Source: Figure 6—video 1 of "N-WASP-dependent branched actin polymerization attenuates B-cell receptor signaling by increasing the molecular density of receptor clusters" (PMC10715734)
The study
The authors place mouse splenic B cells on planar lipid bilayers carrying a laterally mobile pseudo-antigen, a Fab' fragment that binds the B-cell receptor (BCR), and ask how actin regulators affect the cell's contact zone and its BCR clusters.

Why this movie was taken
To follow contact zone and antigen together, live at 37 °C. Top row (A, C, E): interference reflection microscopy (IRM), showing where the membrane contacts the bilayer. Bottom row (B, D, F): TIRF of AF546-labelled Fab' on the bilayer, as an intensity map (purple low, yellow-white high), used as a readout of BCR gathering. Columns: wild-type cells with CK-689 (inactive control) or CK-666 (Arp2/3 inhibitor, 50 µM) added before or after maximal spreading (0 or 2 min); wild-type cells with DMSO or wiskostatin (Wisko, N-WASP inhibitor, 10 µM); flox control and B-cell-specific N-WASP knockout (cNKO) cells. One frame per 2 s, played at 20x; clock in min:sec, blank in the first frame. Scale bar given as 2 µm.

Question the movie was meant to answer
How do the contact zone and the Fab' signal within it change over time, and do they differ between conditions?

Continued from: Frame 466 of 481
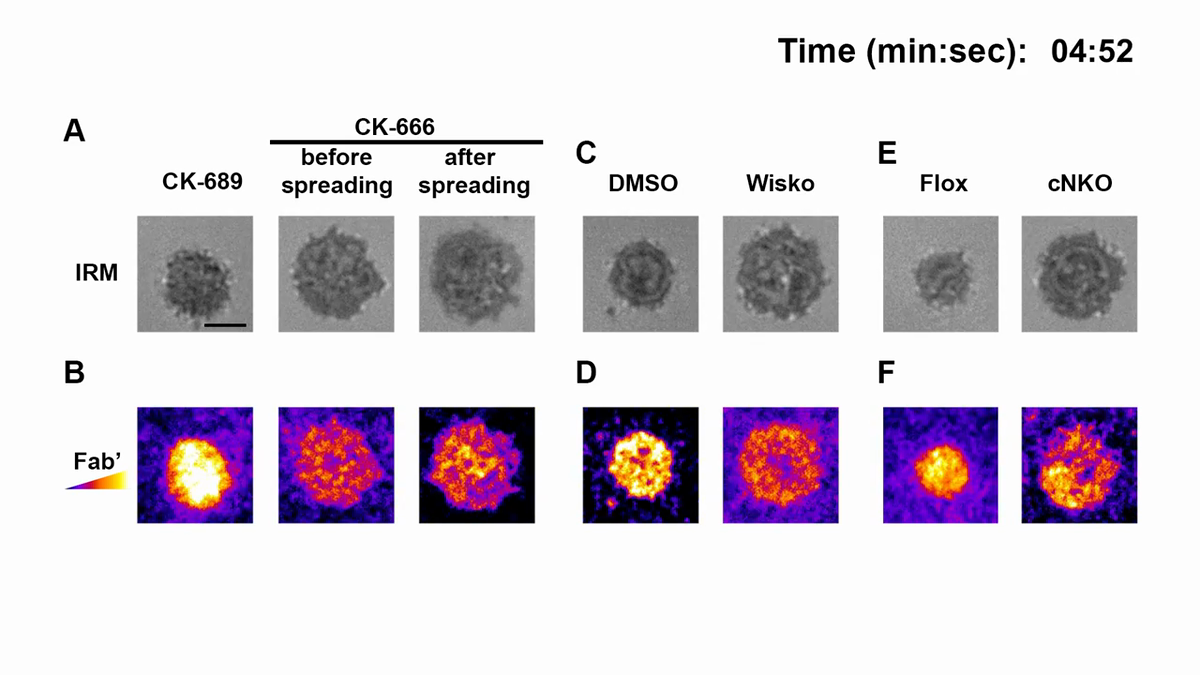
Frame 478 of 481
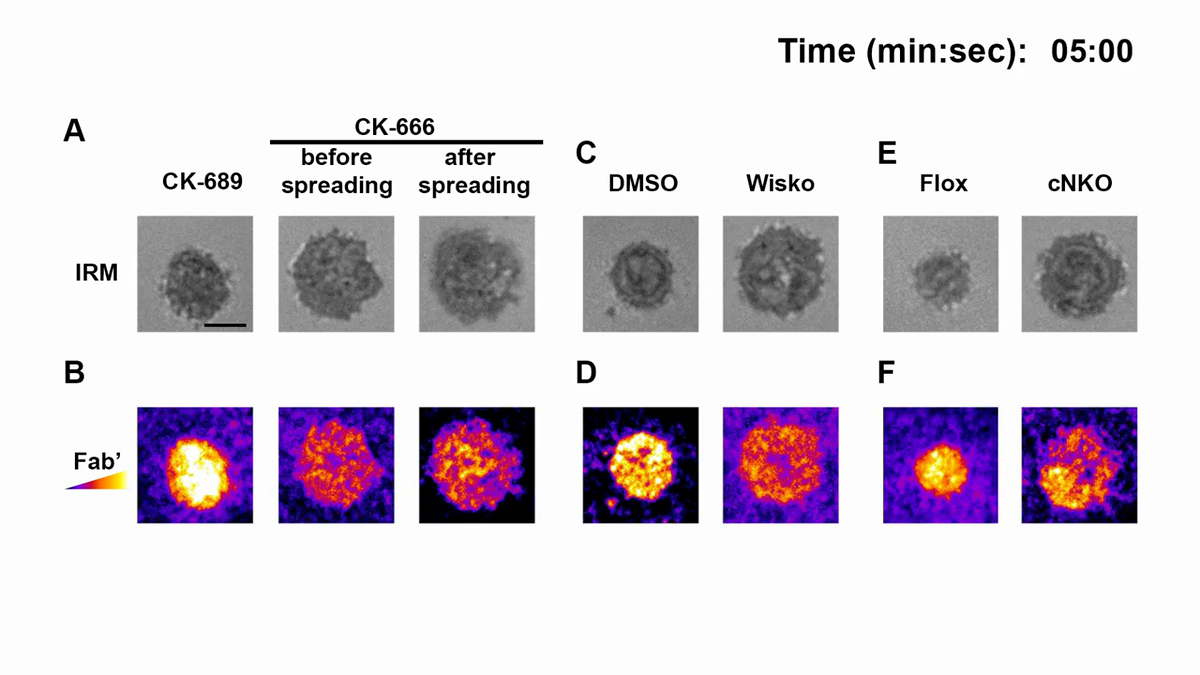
The B cells end the recording in the states they had already reached, with only local edge and cluster movement over these 8 s. The CK-689, DMSO and flox cells hold contracted contacts over compact Fab', while the early-CK-666, wiskostatin and cNKO cells stay spread with antigen loose, ring-like or weighted to one flank.

The "after spreading" cell, about 3 min into CK-666, keeps its broad, notched contact and a loose Fab' network that is still a little weaker on the notched flank. The early-CK-666 cell keeps its pointed lobe, slightly blunted, and such edge movement does not add up to contraction.

Together the cells suggest that N-WASP-activated Arp2/3 helps turn a spread contact into a contracted, antigen-dense one. The recording cannot say whether contraction is lost or only late: in earlier work, cNKO contacts did shrink, at about 7 min (PMC3818172). Whether this changes signalling is not visible here.

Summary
B cells meeting mobile Fab' adhere, spread with what is probably actin-driven protrusion, then contract and gather antigen. In the first frame, about 18 s before clock zero, IRM shows bare bilayer and Fab' is scattered; by 0:00 all seven cells hover as fringes, and by 0:22 all have touched down, the CK-689 and still-untreated "after spreading" cells spreading fastest. At 0:52 every contact has grown further, and Fab' puncta, probably BCR-bound, join into networks.

The CK-689 contact peaks near 0:55 and loses about 23% of its area by 2:12; flox peaks near 1:00 and loses about a fifth by 2:12; DMSO rounds up and loses about 11% by 2:52. All three then sit over dense antigen. The early-CK-666, wiskostatin and cNKO cells instead keep widening, round out and stay spread to 5:00 with dimmer or patchier Fab'. The cell given CK-666 at 2:00 was already widening and grows by more than a quarter before levelling off near 3:50, with a loose network. Branched actin made through N-WASP and Arp2/3 probably couples contraction to cluster condensation. Forces and actin were not imaged here, but companion LifeAct frames of the same CK-689 and CK-666 cells show actin foci across the contracted contact and broad peripheral actin in the CK-666 contacts.

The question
The movie answers partly. Contact and Fab' both grow early (frames 61 to 106). From about frame 110 to 226 the CK-689 and flox contacts shrink as Fab' condenses, with a smaller loss in DMSO, while early-CK-666, wiskostatin and cNKO contacts enlarge and keep Fab' scattered, ring-like or weighted to one flank (frames 166 to 478). Fab' summed over the contact still rises in these cells, by display brightness about threefold or more from 0:52 to 4:52, so what they lack is density and centralisation, not accumulation. CK-666 after spreading gives a similar lack of contraction, but that cell had not begun contracting before the drug. Early CK-666 did not prevent spreading, and slowing cannot be shown, since its contact matched or exceeded the DMSO and flox contacts. Five minutes is too short to separate lost from delayed contraction: cNKO cells contracted at about 7 min in earlier work (PMC3818172). One cell per condition, saturated CK-689 brightness and uncertain scaling between fields prevent firm or quantitative conclusions.

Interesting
1. A small spot forms beside the DMSO contact, outside any area the contact covered. It is bright in IRM near 2:12, dark by about 2:24, and gathers Fab' within seconds, lasting to 5:00. A membrane fragment or fine extension carrying BCR may have settled from above; a residue left by the retracting edge is less likely. Fairly sure it is adherent and antigen-rich; its origin is a guess. Label membrane and BCR and image continuously in three dimensions.

2. Fab' is sparse at the centre under wiskostatin and off-centre in cNKO. Clusters may form peripherally and fail to move inward, or the central membrane may sit too high to bind antigen. The pattern is fairly clear, but the DMSO cell has a mild central dip too, so it is not specific to N-WASP loss, and the cause is open. Track single clusters alongside F-actin and measure membrane height.

3. CK-689, flox and DMSO Fab' keeps intensifying between 2:12 and 2:52 while contact area changes little. Antigen capture or inward packing may outlast edge retraction. Moderately sure for these cells. Photobleach Fab' around or within the contact to separate new arrival from redistribution.

